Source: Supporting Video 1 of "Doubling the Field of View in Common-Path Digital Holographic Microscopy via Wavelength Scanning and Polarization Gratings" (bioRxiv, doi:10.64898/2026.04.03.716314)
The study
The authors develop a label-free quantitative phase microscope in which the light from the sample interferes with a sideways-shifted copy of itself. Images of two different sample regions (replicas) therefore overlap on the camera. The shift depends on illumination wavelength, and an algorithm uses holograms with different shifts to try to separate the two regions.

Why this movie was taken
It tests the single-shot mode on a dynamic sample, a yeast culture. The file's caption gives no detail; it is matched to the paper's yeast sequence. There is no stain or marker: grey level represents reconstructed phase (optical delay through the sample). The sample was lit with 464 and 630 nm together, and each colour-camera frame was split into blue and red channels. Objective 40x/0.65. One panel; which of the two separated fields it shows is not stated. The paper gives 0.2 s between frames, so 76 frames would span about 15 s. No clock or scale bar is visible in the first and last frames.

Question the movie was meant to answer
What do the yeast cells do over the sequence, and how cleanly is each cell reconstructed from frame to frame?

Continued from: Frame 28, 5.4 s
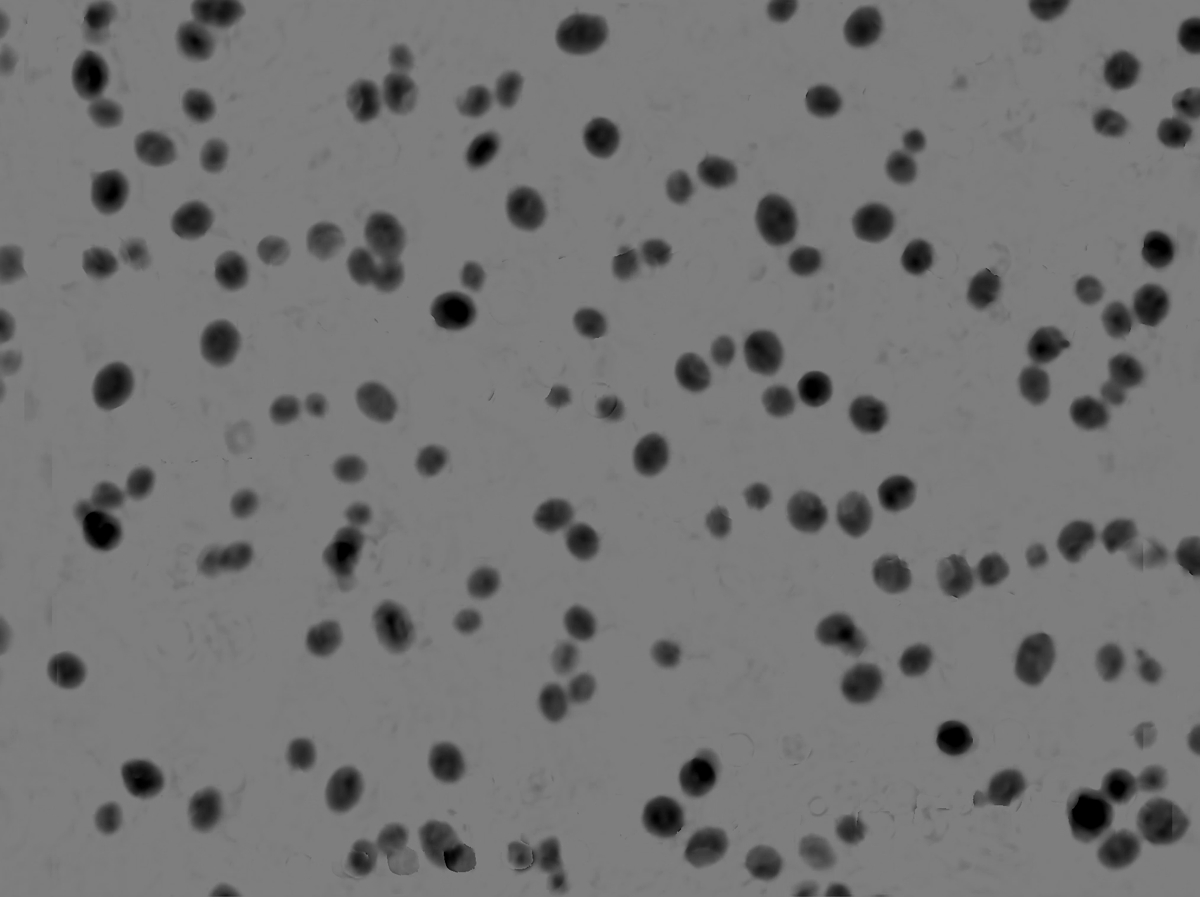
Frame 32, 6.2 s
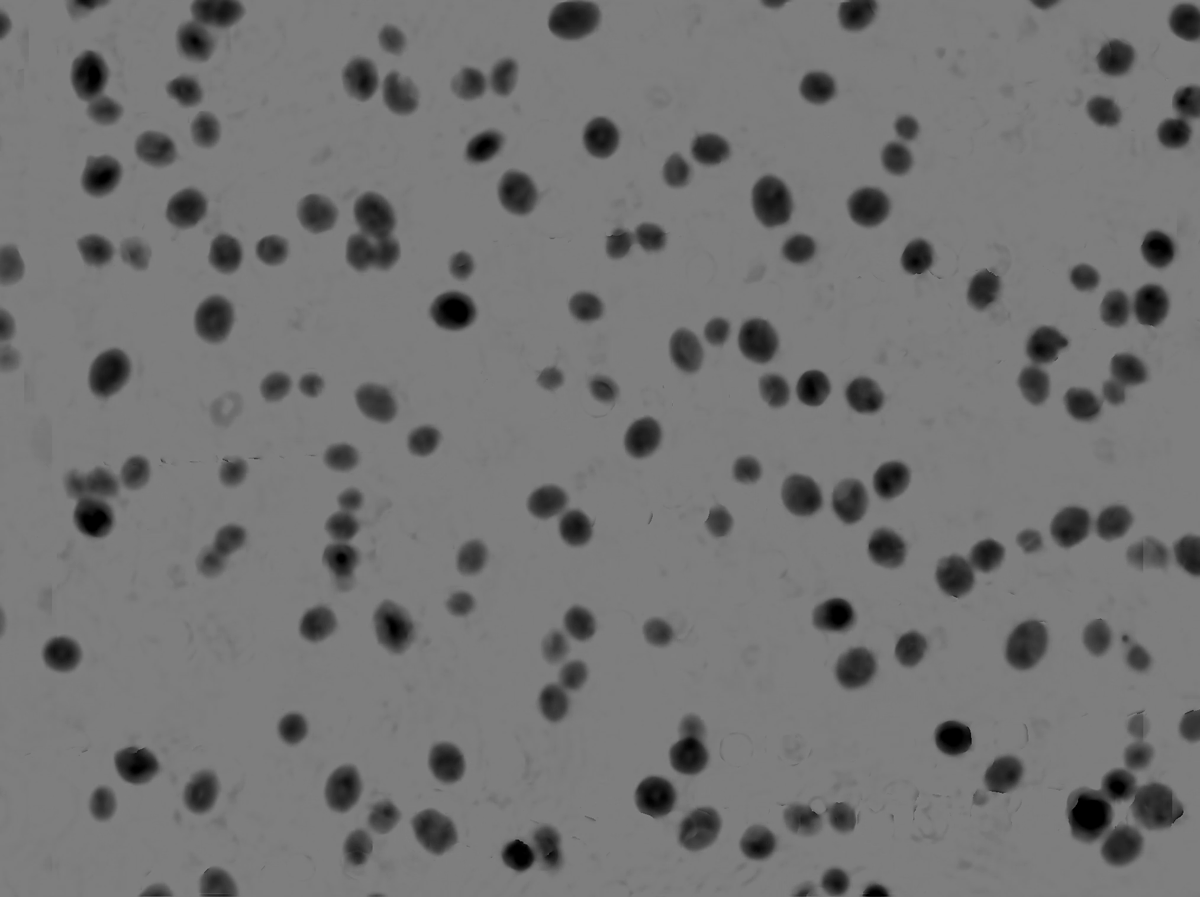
The shear flow continues, and overlapping yeast come apart or merge as cells at different heights would, not as budding cells. In the left-of-centre clump, the drifter that had stacked over the stuck cell to near black comes out downstream as a separate cell. At lower left, the pale lobe on the dense drifter pulls free ahead of it. Near the bottom, the hidden partner of the dark cell emerges as predicted, while the new dark-lens pair right of centre blackens as the pale cell slips almost wholly into its neighbour.

In a column of four, the top and bottom cells stay put while two small pale cells slide past, so that chain was not bonded. The stuck group gains again: near the top, a dark tilted oval that had drifted since 0.0 s halts by about 6.2 s, alone, so no neighbour blocked it.

At 5.6 s a disc row beside a dense drifter near the bottom cuts a cell farther along to a crescent, whole again by 5.8 s. At 6.0 s the dense cell that stopped at lower right pales beside a similar row, gone by 6.2 s. The spacing matches the lower-edge discs, about 1.5 cell diameters, which supports replica-separation failure, not lysis.

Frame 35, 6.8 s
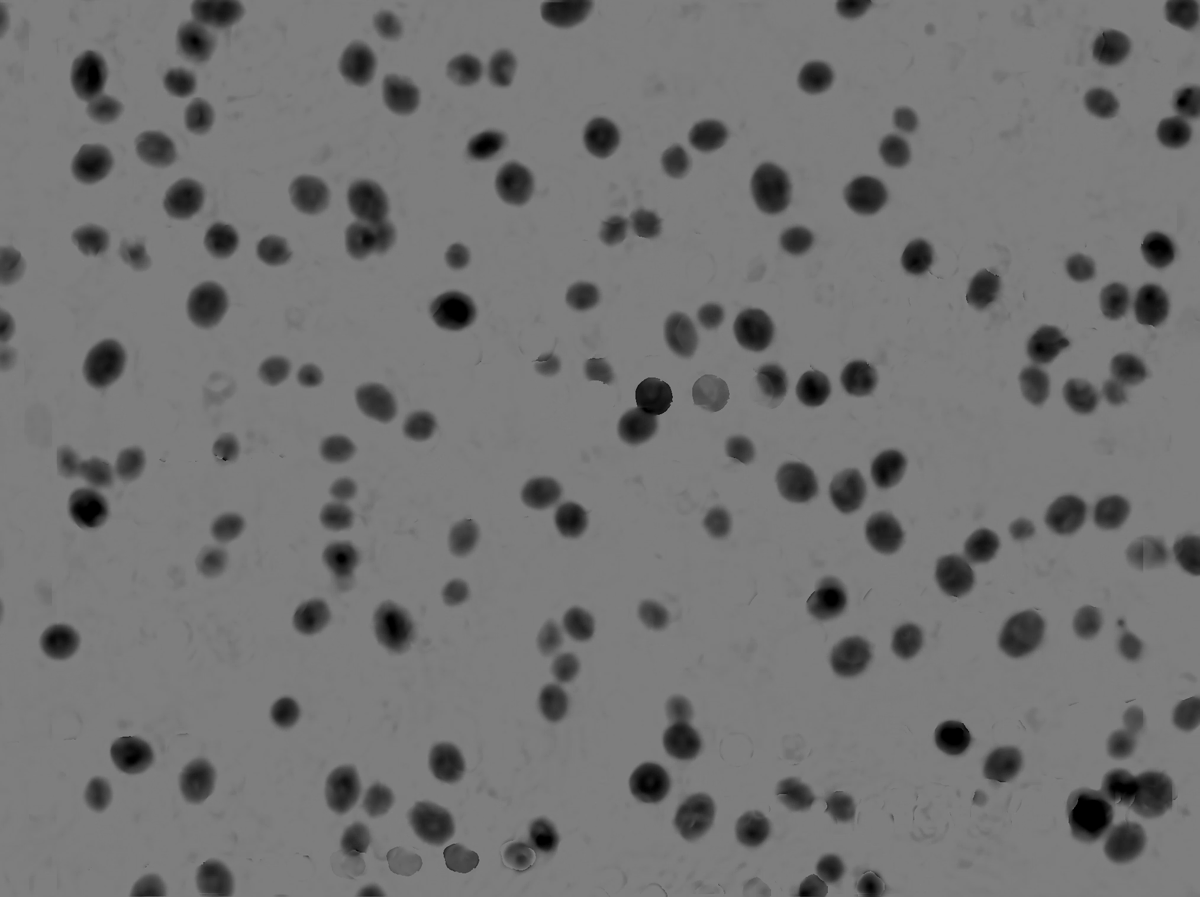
Shear flow is still opening the yeast groups, again without any sign of growth. In the touching pair left of centre, the upper cell drifts away while the lower holds nearly still, and near the top a large drifter leaves its stuck neighbour. The blackened pair right of centre begins to unstack: a paler margin now shows above its dark core, probably as the faster cell emerges downstream. At lower right, a large drifter moves the other way, into a stuck cell's outline, making a new dark overlap.

The pale horseshoe moves roughly twice as far as many large cells, so it is probably a real, optically thin body high in the flow, perhaps a dead cell.

The lower-right stuck cell pales again at 6.4–6.6 s and is dark by 6.8 s, when the lower-edge stuck cell becomes a ring. A third row of discs, near the centre, stays fixed as drifters pass. The densest cells seem most prone, perhaps because their large delay is assigned wrongly and the error repeats at the replica shift.

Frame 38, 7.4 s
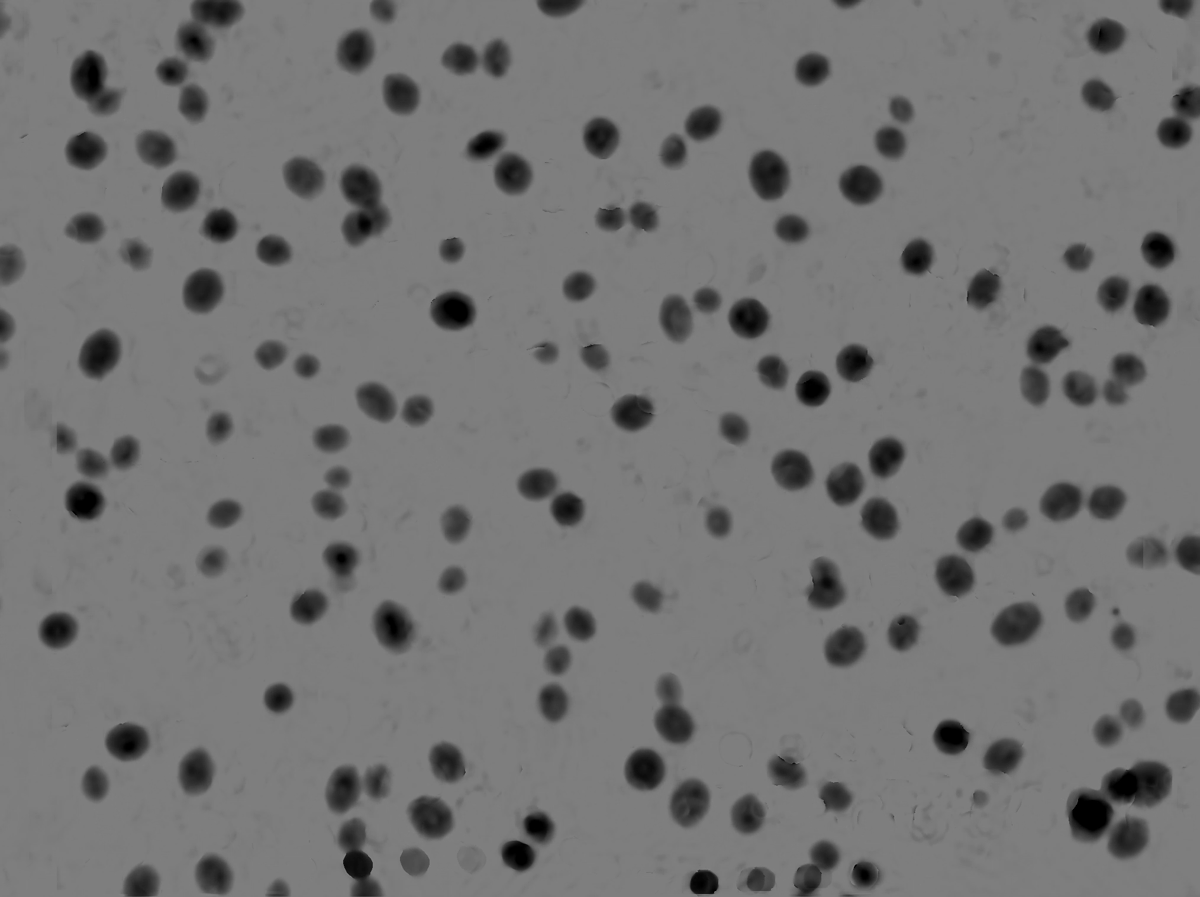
The shear flow keeps unstacking yeast that only looked joined. The blackened pair in the close-up opens as predicted: a pale cell slides out downstream while its partner holds back, so the dark core shrinks to a small lens between two lobes. At far left, the leading cell of a touching trio moves about twice as far as the other two, so it was probably not bonded to them. The opposite happens at upper left, where a small pale drifter begins to slide under or over a large stuck cell. Below the opening pair, a dark dot appears in one drifter within 0.2 s, more likely a phase error than a new granule.

The central discs vanish by 7.0 s, leaving normal cells. Along the lower edge, the stuck ring is a dark cell again by 7.2 s though its discs persist, so the two errors need not coincide. A new disc row with similar spacing appears beside a cell that is drifting, so adhesion is not required.

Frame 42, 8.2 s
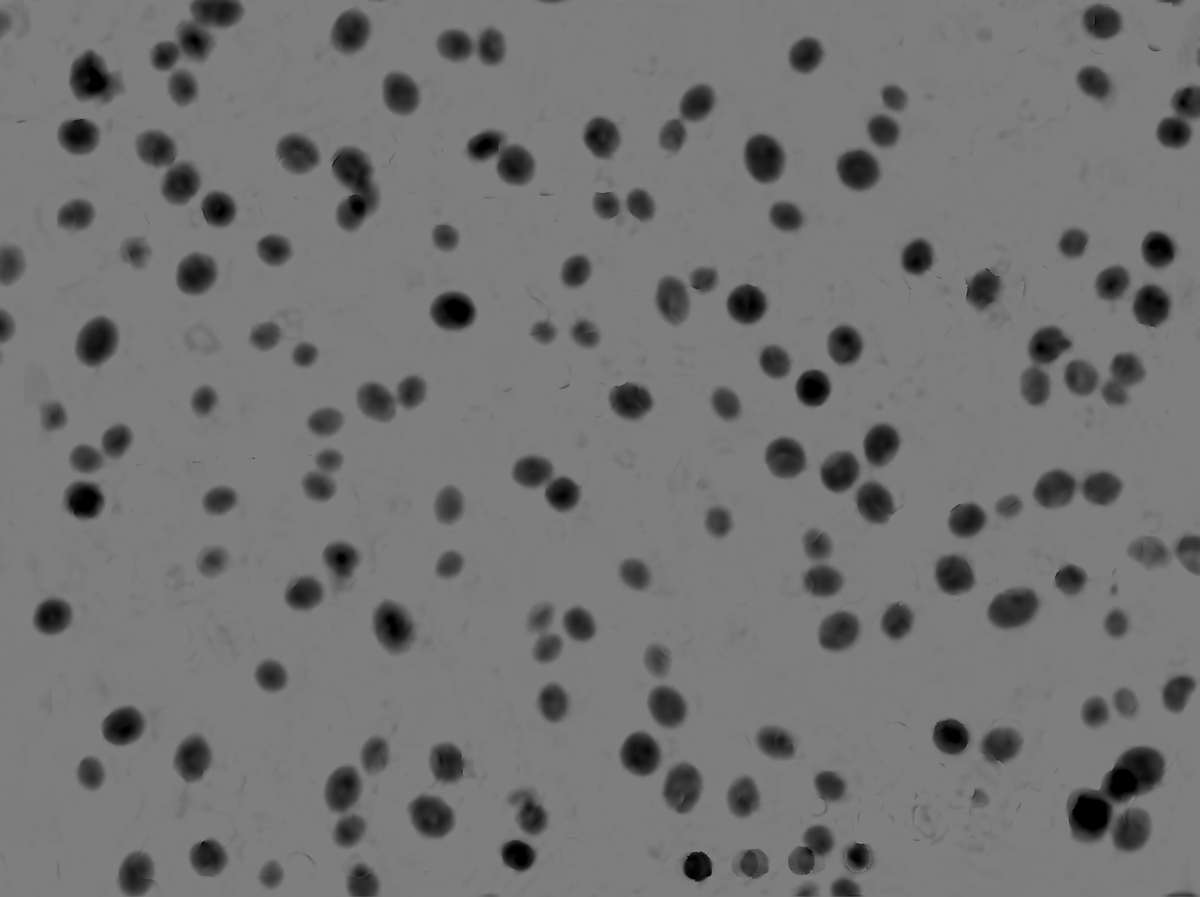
Shear flow finishes separating the close-up pair: its dark lens disappears by 7.6 s as the pale cell clears its partner, and a narrow gap then opens. The gain came from stacking, as each cell alone is only moderately dark. At far left, the trio's leading cell is now clearly apart. At upper left, the small drifter slides almost wholly into the stuck cell's outline. In a clump at upper left, a pale cell slips toward its upper neighbour, briefly making a false bridge.

Drifting is giving way to arrest. A large oval near the centre, another near the bottom and a very dense cell at left all stop by about 8.0 s, and the cells still moving go about a fifth slower than at the start. The stream may be weakening, or cells may be sinking into slower layers near the glass.

The dark dot turns into an edge notch and largely fades by 8.0 s, supporting phase error over a granule. The stuck cell's lower-edge discs vanish by 7.8 s. The other row moves with the flow beside its drifting source, so discs follow their source cell, and immobility alone does not identify a ghost. No growth is visible.

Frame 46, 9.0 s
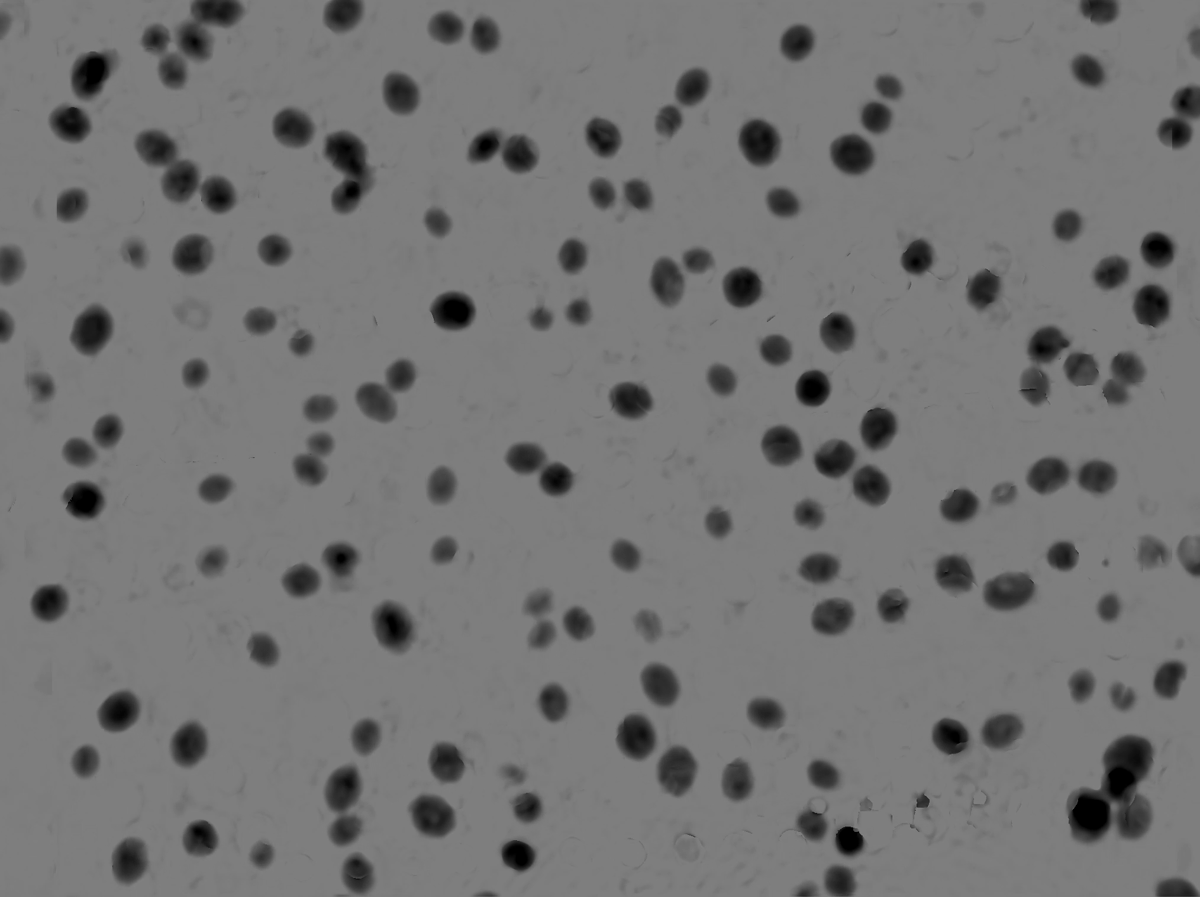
Shear flow goes on sorting the yeast by height while some contacts steer them. In the close-up, a small pale cell outruns the oval cell behind it more than twofold, opening a gap. Near the bottom, a faint lobe leaves a darker cell on the downstream side, another false bud. A similar pale cell in the close-up stays fixed, so small size does not guarantee a fast, high position; that one has probably adhered.

At upper left of centre, a large drifter touching a stuck cell veers up and slightly right, against the general leftward drift. This is probably rigid walls meeting at one height. The lower-right overlap stays dark almost in place while the large drifter moves on, as expected because a stuck cell has sat there since 0.0 s and the drifter is only passing across it.

At 8.4 s a dense drifter turns into a pale ring with a dark disc over its neighbour. It is notched at 8.6 s and intact by 8.8 s, again favouring replica-separation error over lysis. The lower-edge discs collapse by 8.6 s, leaving one dark drifting cell.

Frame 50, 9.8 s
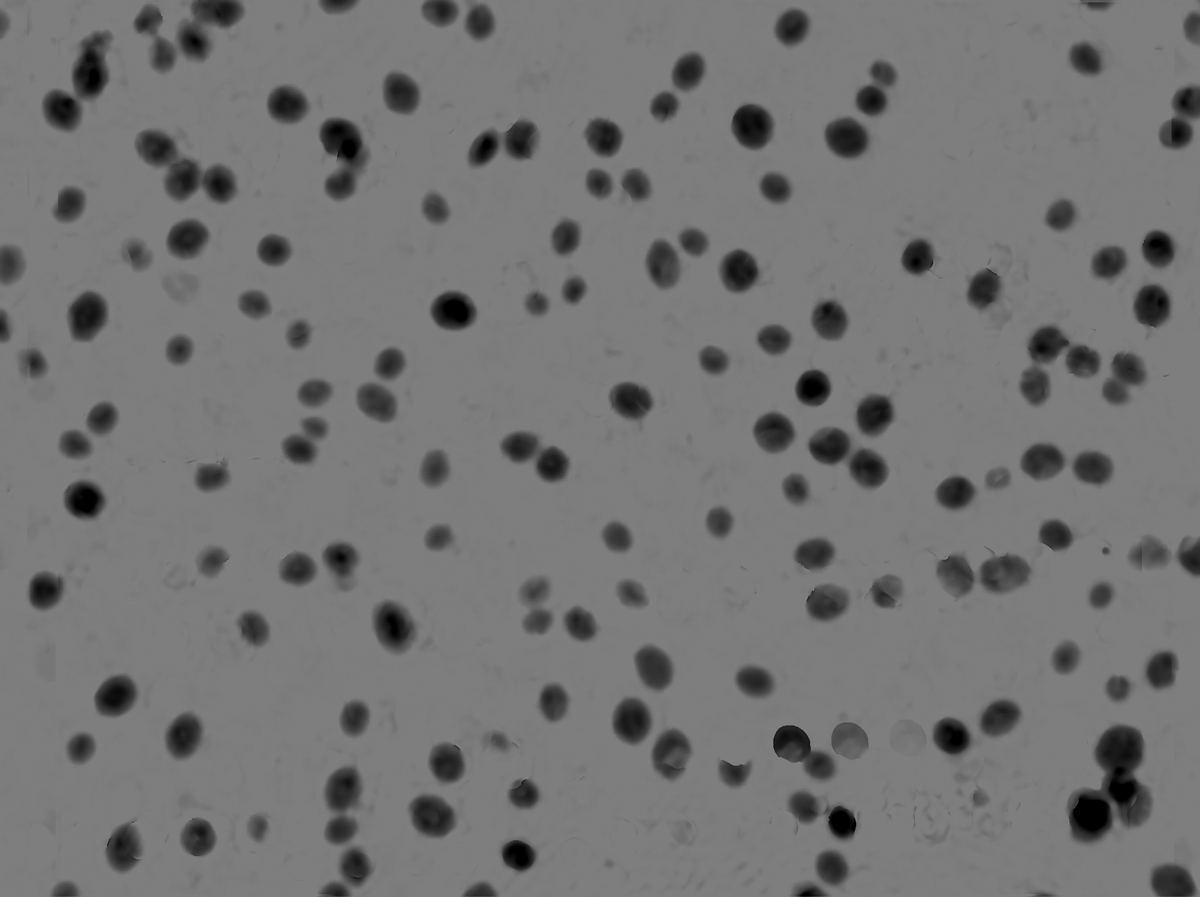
The flow carries most yeast with a similar relative spread of speeds, but the adherent group is still gaining: at lower left, a drifter stops within about 0.4 s near 9.2 s with nothing beside it, as if it caught on the glass. In the close-up, a small pale cell below the group of four moves roughly twice as far as its larger neighbours, while another small one nearby still holds, consistent with adhesion. At lower right, the large drifter moves clear and uncovers the stuck cell it had darkened. At upper left of centre, the deflected drifter keeps passing its stuck neighbour, still lacking the usual leftward drift.

At 9.8 s, evenly spaced discs suddenly appear beside the dense cell that stopped at lower right around 4.0 s. Continued at that spacing, their row reaches two cells, one now cut to a crescent and the other carrying a pale patch. These cells are probably not breaking; replica-separation error seems to be subtracting delay from them. Just above, several cells in one band pale together and gain seams by 9.6–9.8 s, roughly at multiples of that spacing, so error is likelier than shared loss of contents.

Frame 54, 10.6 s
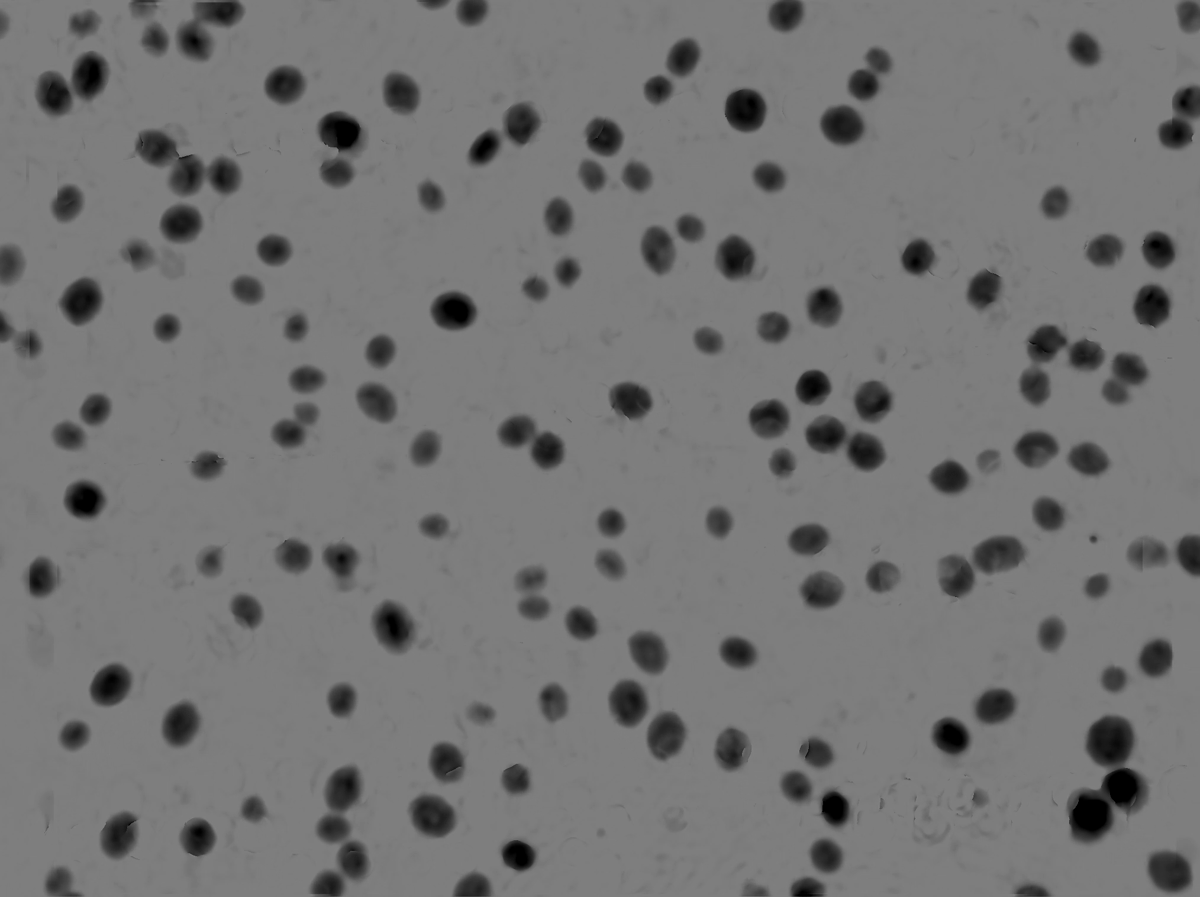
The shear flow keeps stacking and clearing the yeast, while touching cells are steered where they share a height. At lower right, the pale drifter beside the uncovered stuck cell slides almost wholly over or under it, making one near-black rounded body. In the upper-left clump, a smaller overlapping cell slips into the large cell's outline in the same way. At far upper left, a pale body clears its dense stuck neighbour downstream while another drifter slides alongside. Just inward, two touching cells move up and slightly right beside a stuck cell, against the general leftward drift, probably as one rigid wall pushes the next.

By 10.0 s the discs are gone and the crescent is a rounded cell again, though pale edge patches recur. The seamed band partly recovers, further disfavouring lysis. At 10.2 s the dense drifter near the bottom gains a dark, bud-like lobe and faint discs at the familiar spacing, all gone by 10.4 s: reconstruction error, not budding.

